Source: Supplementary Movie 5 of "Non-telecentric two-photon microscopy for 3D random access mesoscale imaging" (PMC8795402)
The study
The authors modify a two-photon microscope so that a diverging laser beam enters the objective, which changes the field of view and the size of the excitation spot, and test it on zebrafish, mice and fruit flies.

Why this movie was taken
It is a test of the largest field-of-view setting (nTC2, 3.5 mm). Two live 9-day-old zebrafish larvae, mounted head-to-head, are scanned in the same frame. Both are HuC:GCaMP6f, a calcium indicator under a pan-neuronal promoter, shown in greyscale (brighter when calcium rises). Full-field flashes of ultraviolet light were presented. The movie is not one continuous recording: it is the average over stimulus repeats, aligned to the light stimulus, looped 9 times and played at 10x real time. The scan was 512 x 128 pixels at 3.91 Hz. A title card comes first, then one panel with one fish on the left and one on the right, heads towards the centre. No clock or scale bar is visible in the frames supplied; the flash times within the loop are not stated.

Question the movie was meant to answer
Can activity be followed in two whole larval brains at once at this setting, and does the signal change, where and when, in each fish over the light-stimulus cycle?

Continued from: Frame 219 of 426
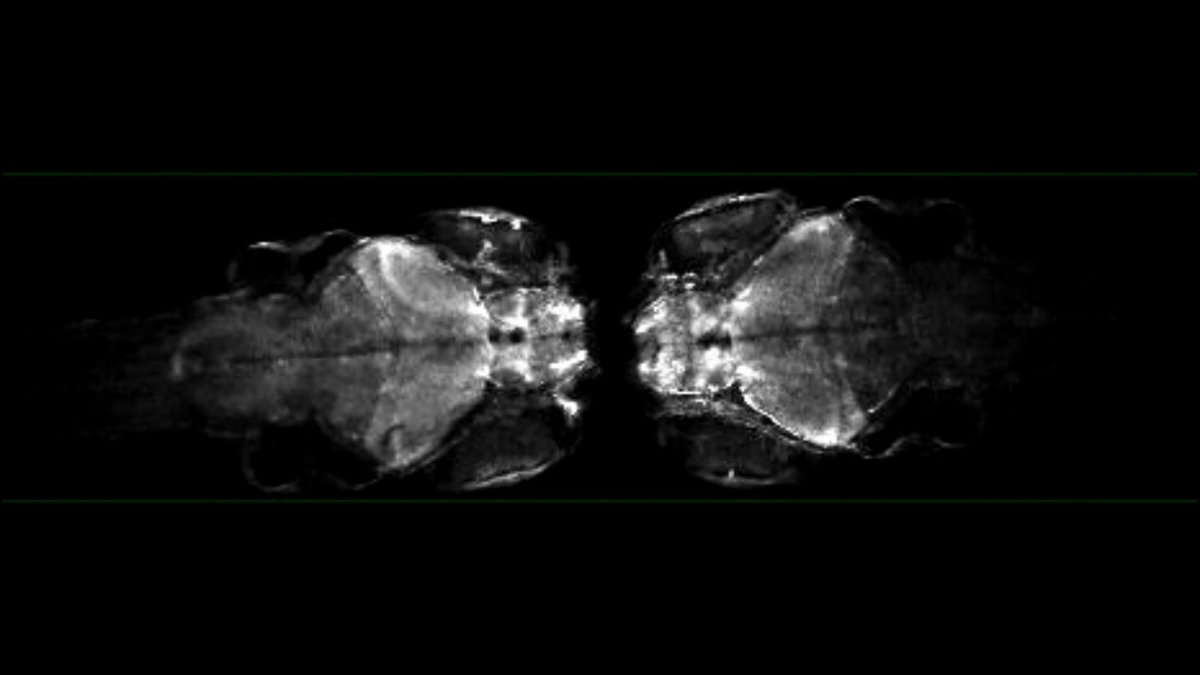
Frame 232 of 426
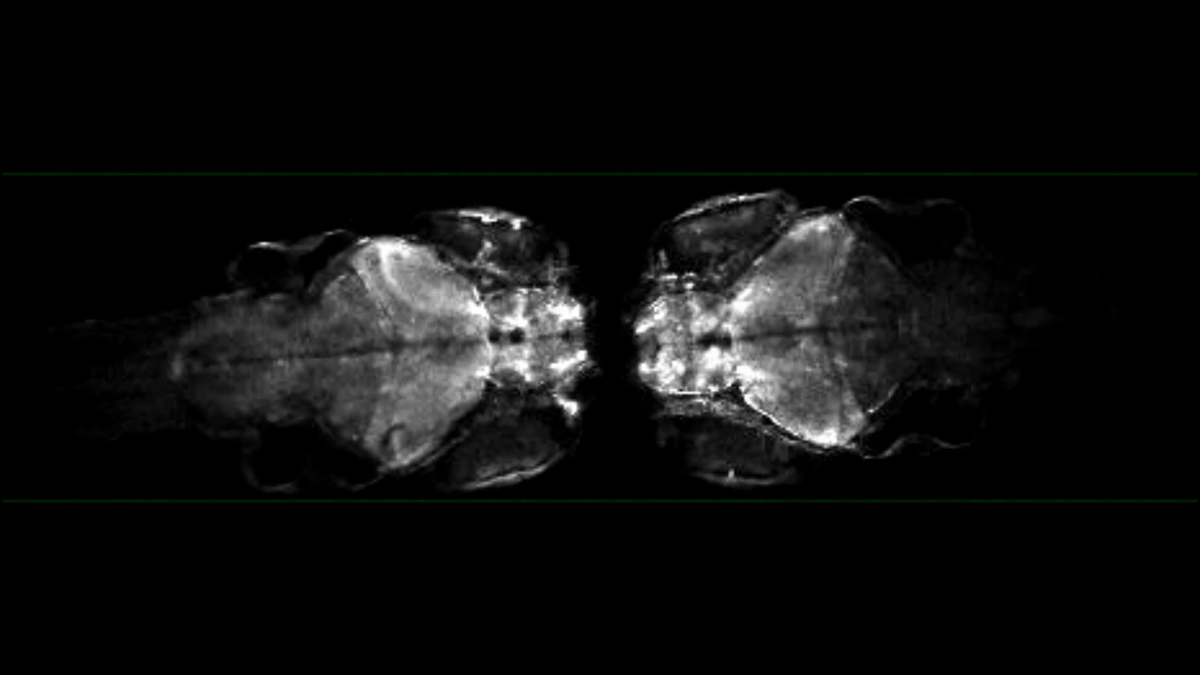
Both brains leave rest and begin the response again. The front tectum starts to brighten on both sides of each fish at about frame 230, and by frame 232 it is about 22% above rest in the right fish and 12% in the left. The medial tectum and the right hindbrain follow within the same few frames, while the right forebrain spots have hardly moved.

Most of the tectal rise is made in about three frames, near 1.3 s. Neighbouring scans share their noise over about four scans, so the average seems to have been smoothed over about 1 s and the true rise may be faster. The onset therefore fits a rapid, shared volley of firing better than gradual recruitment. The left fish's forebrain, both eyes and the outer tectal margins stay nearly flat, which argues against stray flash light or a general brightness change. The tectum just in front of the medial patches brightens slightly too; it only looks darker beside its stronger neighbour.

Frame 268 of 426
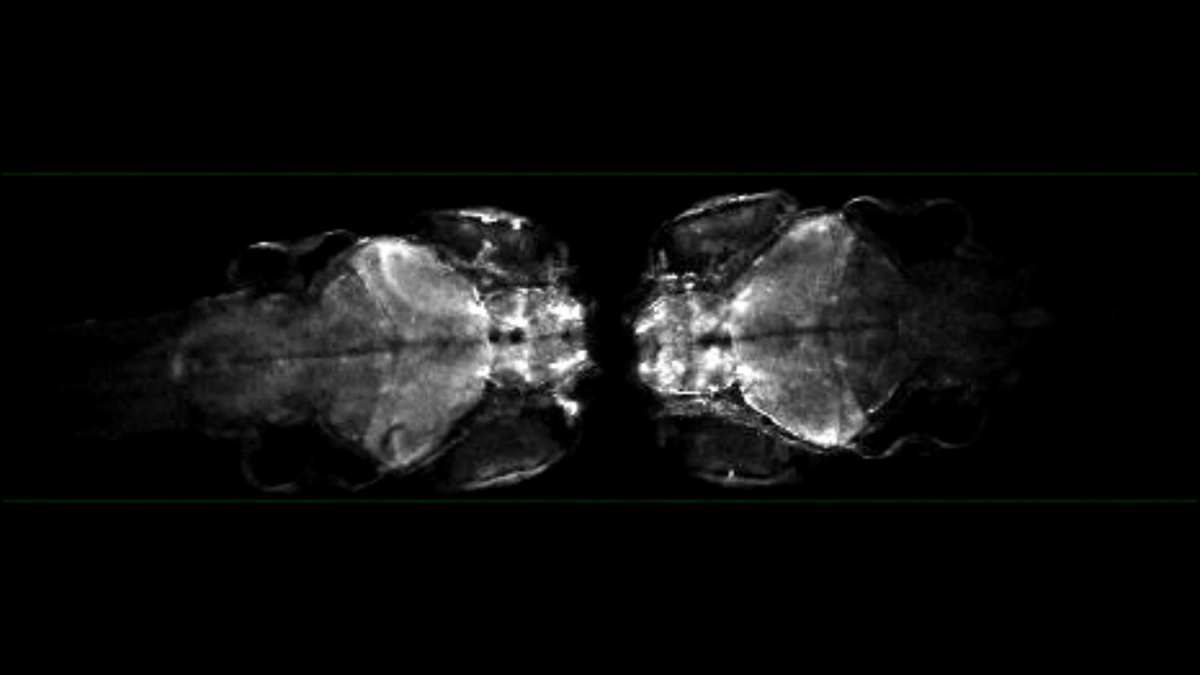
Both brains pass through a whole averaged cycle: peak, recovery, rest and the start of the next rise. The front tectum is at its peak on entry and drops to a shoulder within about four frames. The medial tectum and right hindbrain crest near frame 234 and fade more slowly. The right forebrain spots reach their maximum only near frame 240, where the cycle restarts. Recovery is complete by about frame 251, a rest of about 15 frames follows, and both tecta brighten again in the last two frames.

The regions differ in how long they stay active. The front tectum is mostly transient, as many visual neurons are at a change in light. The medial tectum is more sustained, and the forebrain is delayed and slow. Relay through several synapses, or a response that builds up over the flash, could produce that delay. Every rise is followed by a return to the same level, so neither fish shows lasting change or bleaching. Since this is one mean replayed, the similar height from loop to loop says nothing about habituation.

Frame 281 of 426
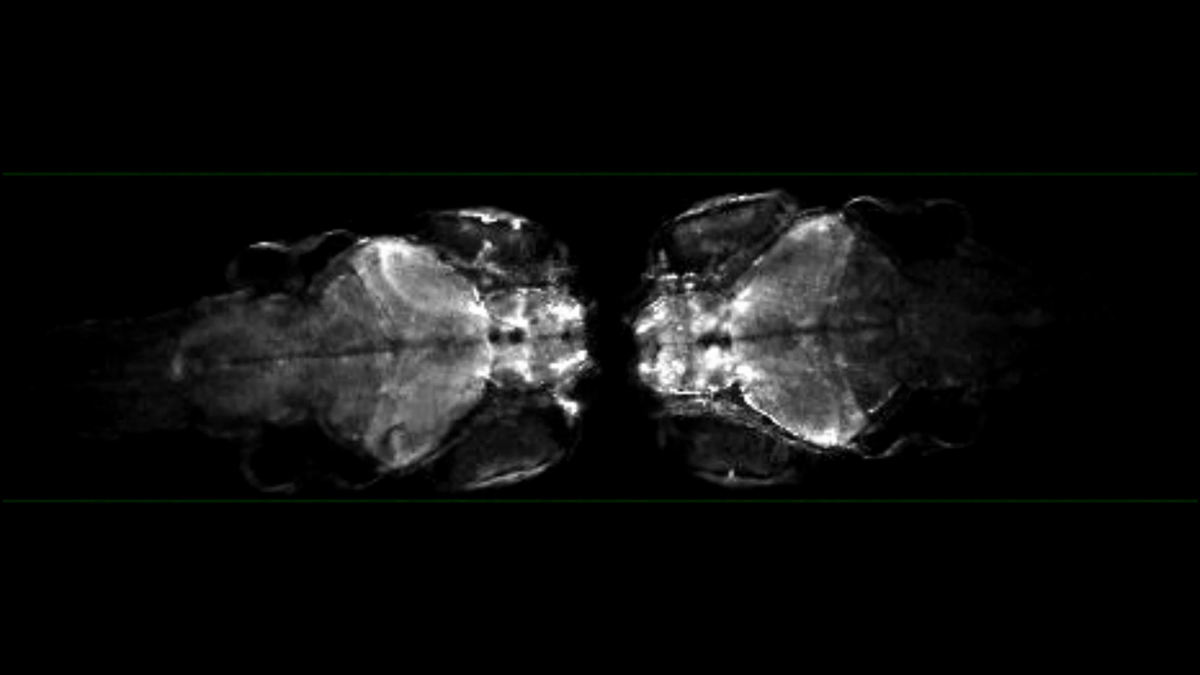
Both brains reach the peak of the response and then decline. The front tectum crests near frame 270 on both sides of both fish. The medial tectum and right hindbrain crest one or two frames later, and all are well on the way down by the end, with the right medial tectum still about 10% above rest and the left about 6%.

Movement through the focal plane does not explain this. Neither brain shifts sideways by a measurable fraction of a cell during the cycle. The bright rim and skin outlines stay fixed, and the tectum just in front of the right medial patches rises by 8 to 11% with them instead of darkening. Local suppression there is therefore not needed either; the area simply responds less than its neighbours. Both hindbrains follow the same course, rising with the tectum and fading by the end, strongly in the right fish and faintly in the left. In other work, flashes at short wavelengths also recruit hindbrain neurons (PMC7694941), which may link light detection to movement.

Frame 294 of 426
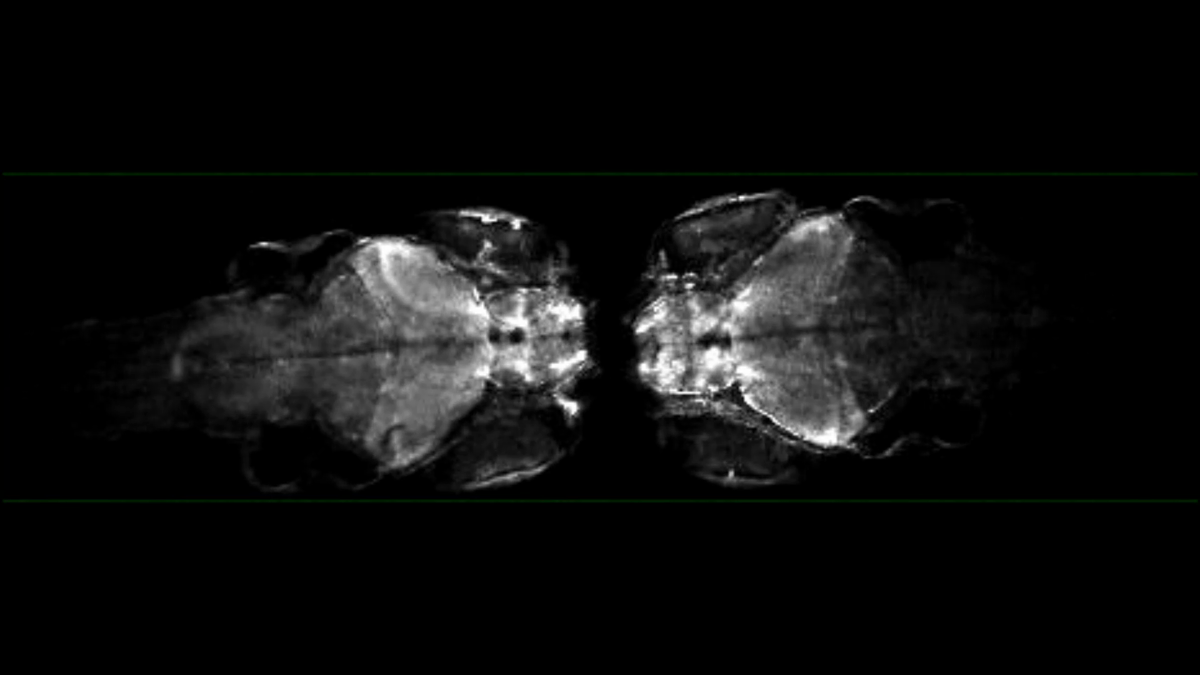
Both brains settle back to rest. The medial tectum of each fish and the right forebrain spots lose their remaining signal over about the first seven frames, and the rest of the interval is quiet. The front tecta and left hindbrain change by about 2% or less, because they had already recovered.

The shared ending is as useful as the shared start. A population in each fish follows the same course, so the two brains were probably following one external event rather than separate bouts of spontaneous firing that happened to survive averaging. The left fish's smaller signal therefore differs in size, not in timing. The front medial tectum of the right fish also returns to rest from slightly above it, with no sign of recovery from a dip.

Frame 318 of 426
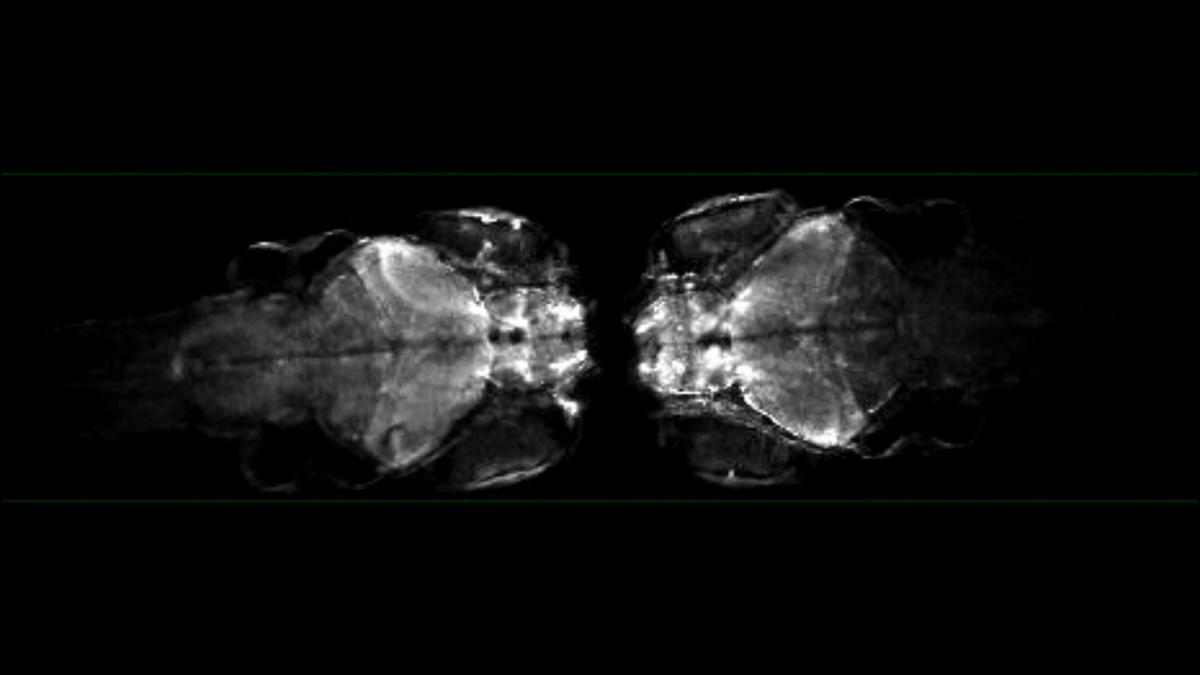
Both brains rest for about nine frames and then run through the rise, peak and first decline of the replayed response. The front tecta brighten from about frame 304 and peak near frame 307. The medial tecta and hindbrains peak near frame 309, and the right forebrain spots near frame 314, as the cycle closes.

The response covers much of the right fish's front and medial tectum, as expected when a full-field flash stimulates a wide part of the retinal map, but it spares the outer margin. The left fish's response is more patchy, with separate front and medial foci. The strongest and most sustained site, beside the midline, could be periventricular tectal cells. The torus longitudinalis is another candidate: it receives tectal input and returns it to tectal pyramidal neurons, a circuit that signals changes in scene luminance in other work (PMC8788132). Its lasting signal would suit such a circuit, but the plane and resolution here do not identify it.

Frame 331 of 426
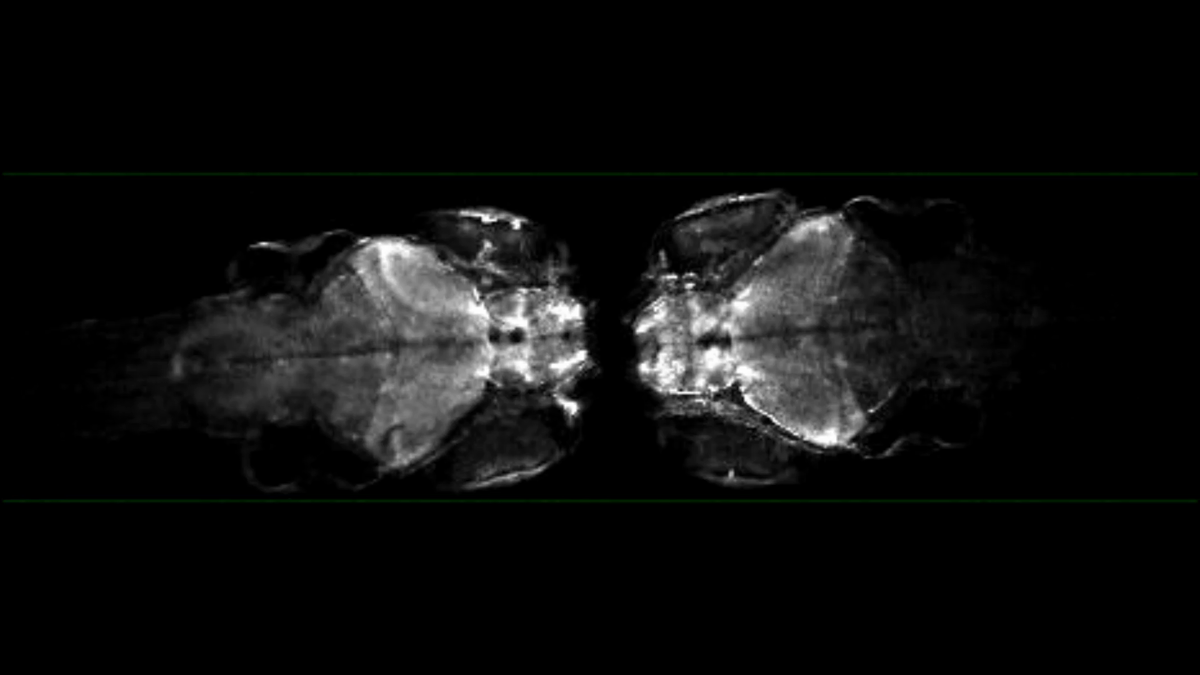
Both brains recover from the response and return to rest. The medial tectum falls from about 12% above rest in the right fish and 8% in the left, and the right forebrain spots from about 6%. All are near rest by about frame 325, while the front tecta have almost no signal left to lose.

This final decline comes just after the cycle restarts and continues without a step from the end of the previous cycle, so the rise and the fade belong to one event that straddles the restart. If the light is still on during the shoulder, the fade could follow its offset. If the flash was brief, the shoulder reflects firing that outlasts it. The frames carry no mark of the flash, so these cannot be separated. Suppression by light is less likely as the main effect: the cycle's clear departure from a long steady level is a rapid rise, in both animals.

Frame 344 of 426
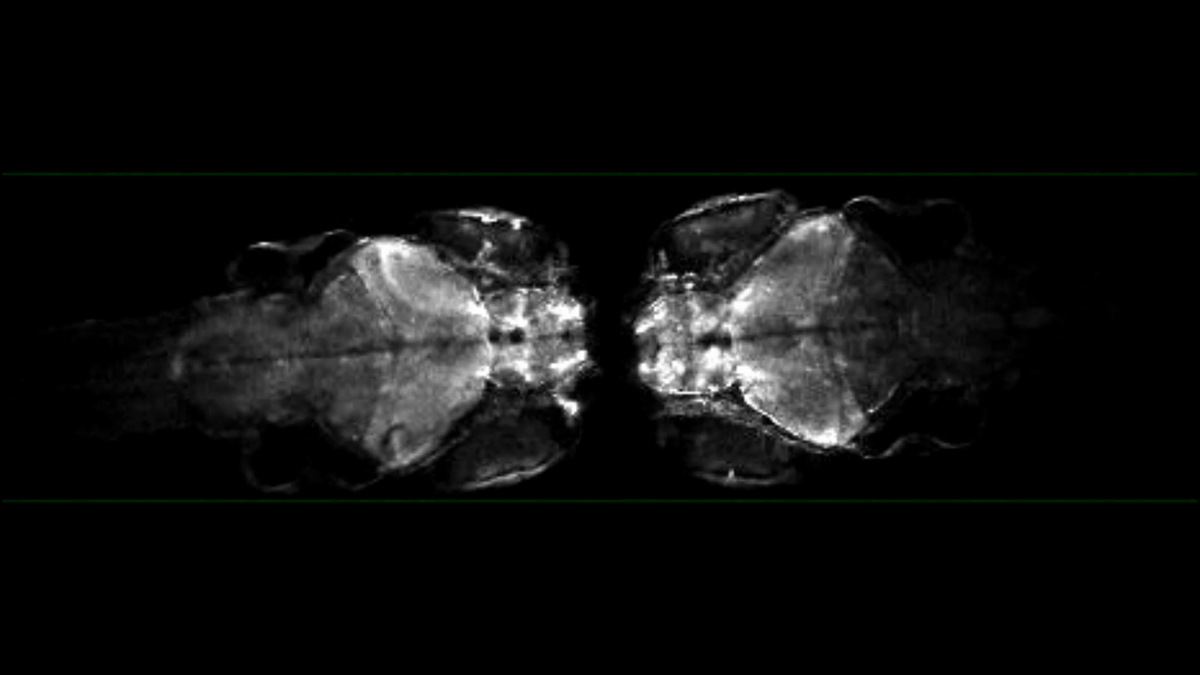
Both brains are quiet until about frame 341 and then start the response again. The front tectum of each fish brightens over the last three frames, to about 22% above rest in the right fish and 12% in the left. The right medial tectum reaches about 24%, the left about 9%, and the right hindbrain about 16%. The right forebrain spots have moved by only 2 to 3%.

The front tectum leads the medial tectum and hindbrain by about half a second and the right forebrain by about a second, measured at half of each rise. Smoothing of the average limits how precisely such gaps can be known, but the order is consistent with visual input reaching the tectum first. The medial tectum just in front of the strong patches brightens by about 8% rather than darkening. Displacement and local suppression both lose support as explanations.

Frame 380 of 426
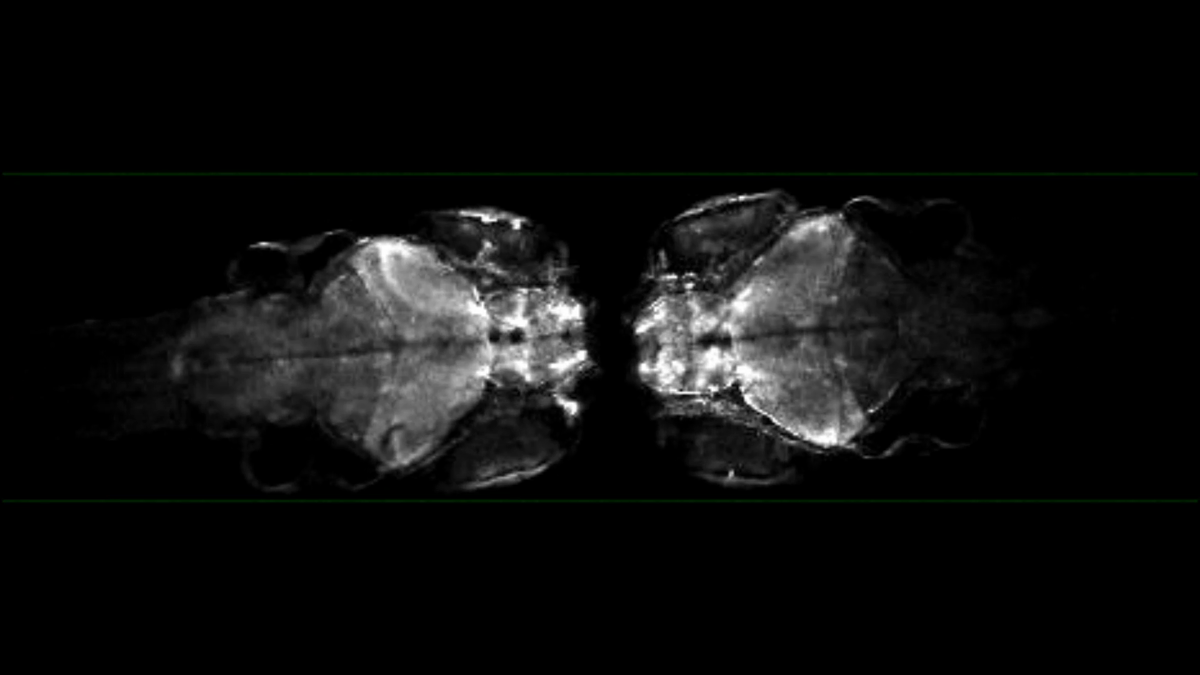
Both brains complete the response, recover, rest and begin again. The front tectum peaks on entry and the medial tectum about two frames later, together with both hindbrains. The right forebrain spots crest near frame 352, where the cycle closes. By about frame 363 all are at rest, and from frame 379 both fish's front tecta are brightening once more. The pattern returns after about 37 frames, equal to about 16 s.

The delayed forebrain signal is confined to the right fish. It includes paired spots in what is probably the telencephalon, and another pair on either side of the midline just in front of the tectum, possibly habenula. In other larvae, the dorsal telencephalon responds to light flashes (PMC4548223) and the habenula to changes in illumination through the thalamus (PMC5670518), so both are plausible downstream targets. The left fish's forebrain stays within about 1%. It may lie at a different depth, or the animal may have been in a different state.

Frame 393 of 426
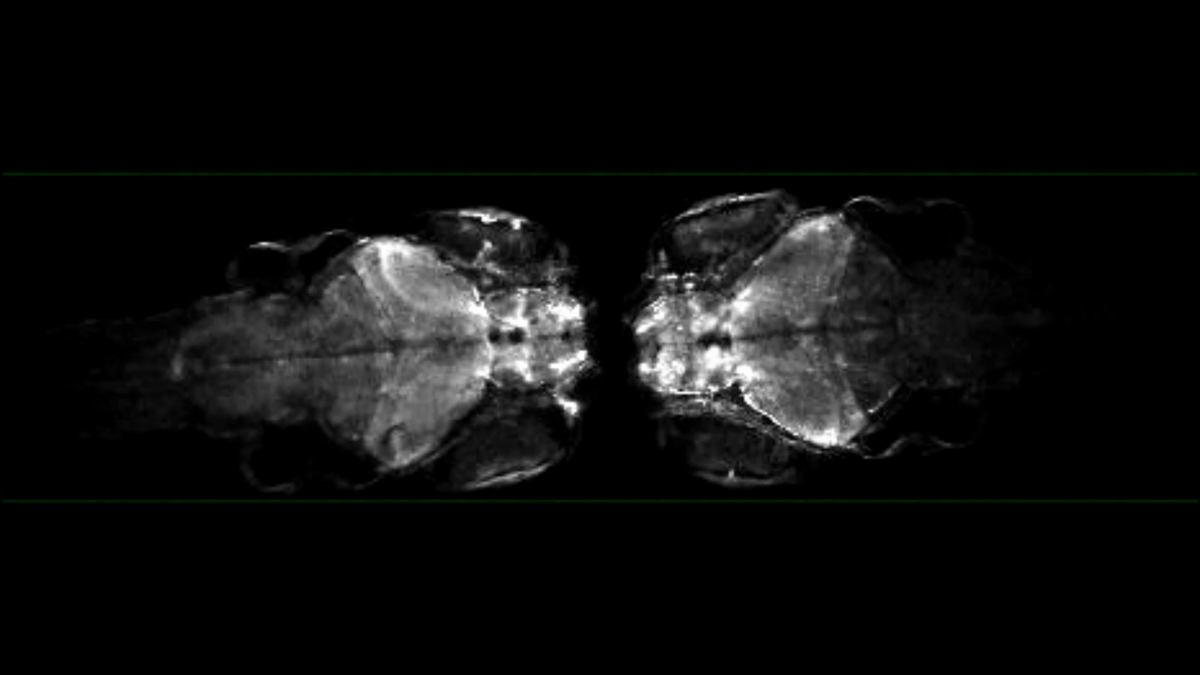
Both brains rise to the peak of the response and then decline. The front tecta crest near frame 382 and the medial tecta and hindbrains near frame 384. By the end the right medial tectum is still about 10% above rest and the left about 6%, while the front tecta are nearly back.

Both lobes of each tectum take part. In larval zebrafish each retina projects to the opposite tectum, so a bilateral response suggests that both eyes, or pathways crossing between the two sides, were driven by the flash. Within the right fish, the bright points beside the midline belong to a wider active area and need not be separate cells: if 512 pixels span the 3.5 mm field, each covers about 7 µm, close to a larval neuron's cell body. The hindbrain signal is transient and much larger in the right fish, which could mean that the flash engaged premotor circuits more strongly in that animal, but its low resting brightness makes the size uncertain.

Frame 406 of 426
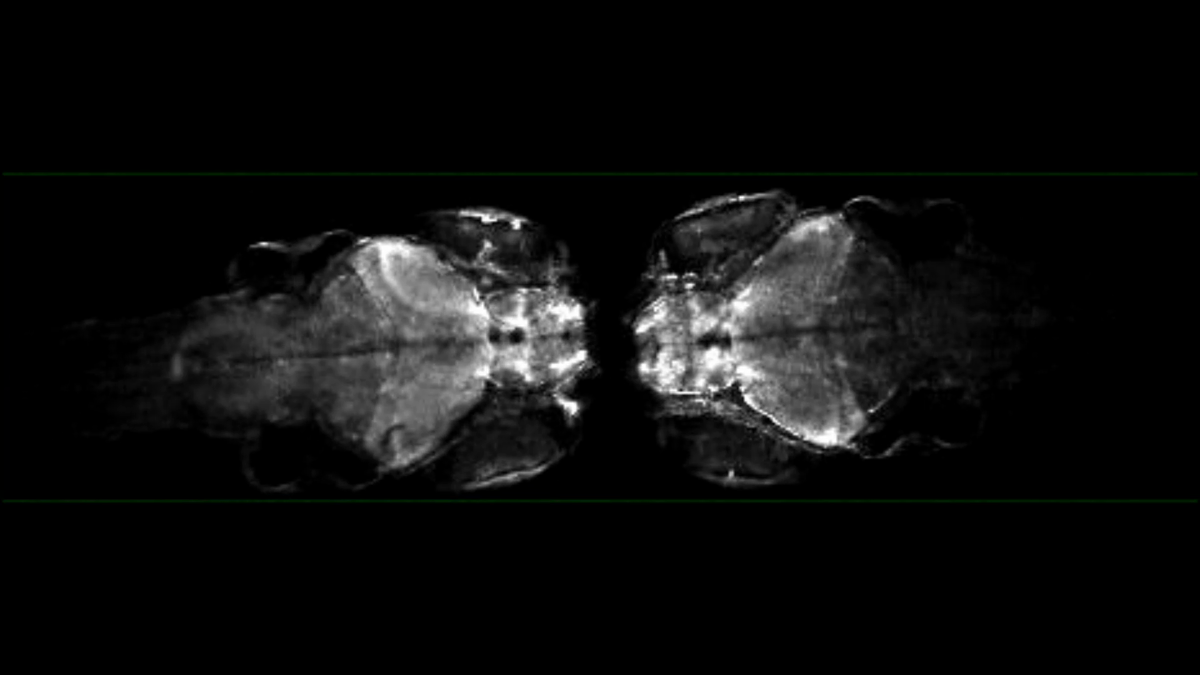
Both brains finish recovering and settle at rest. The medial tecta lose their last 10% in the right fish and 6% in the left within about six or seven frames, and the right forebrain spots fade alongside. From about frame 400 no region stands out from its resting level.

The fade takes about 3 s at 0.43 s per frame, longer than GCaMP6f needs after brief firing, so activity in these regions probably tails off. The shared return completes the same sequence in each fish, so the left fish is responsive too, with a weaker and more localised signal. Depth, tilt or state could set that difference. The medial tectum just in front of the right fish's patches ends at the same resting level it held before the response, without a dip.

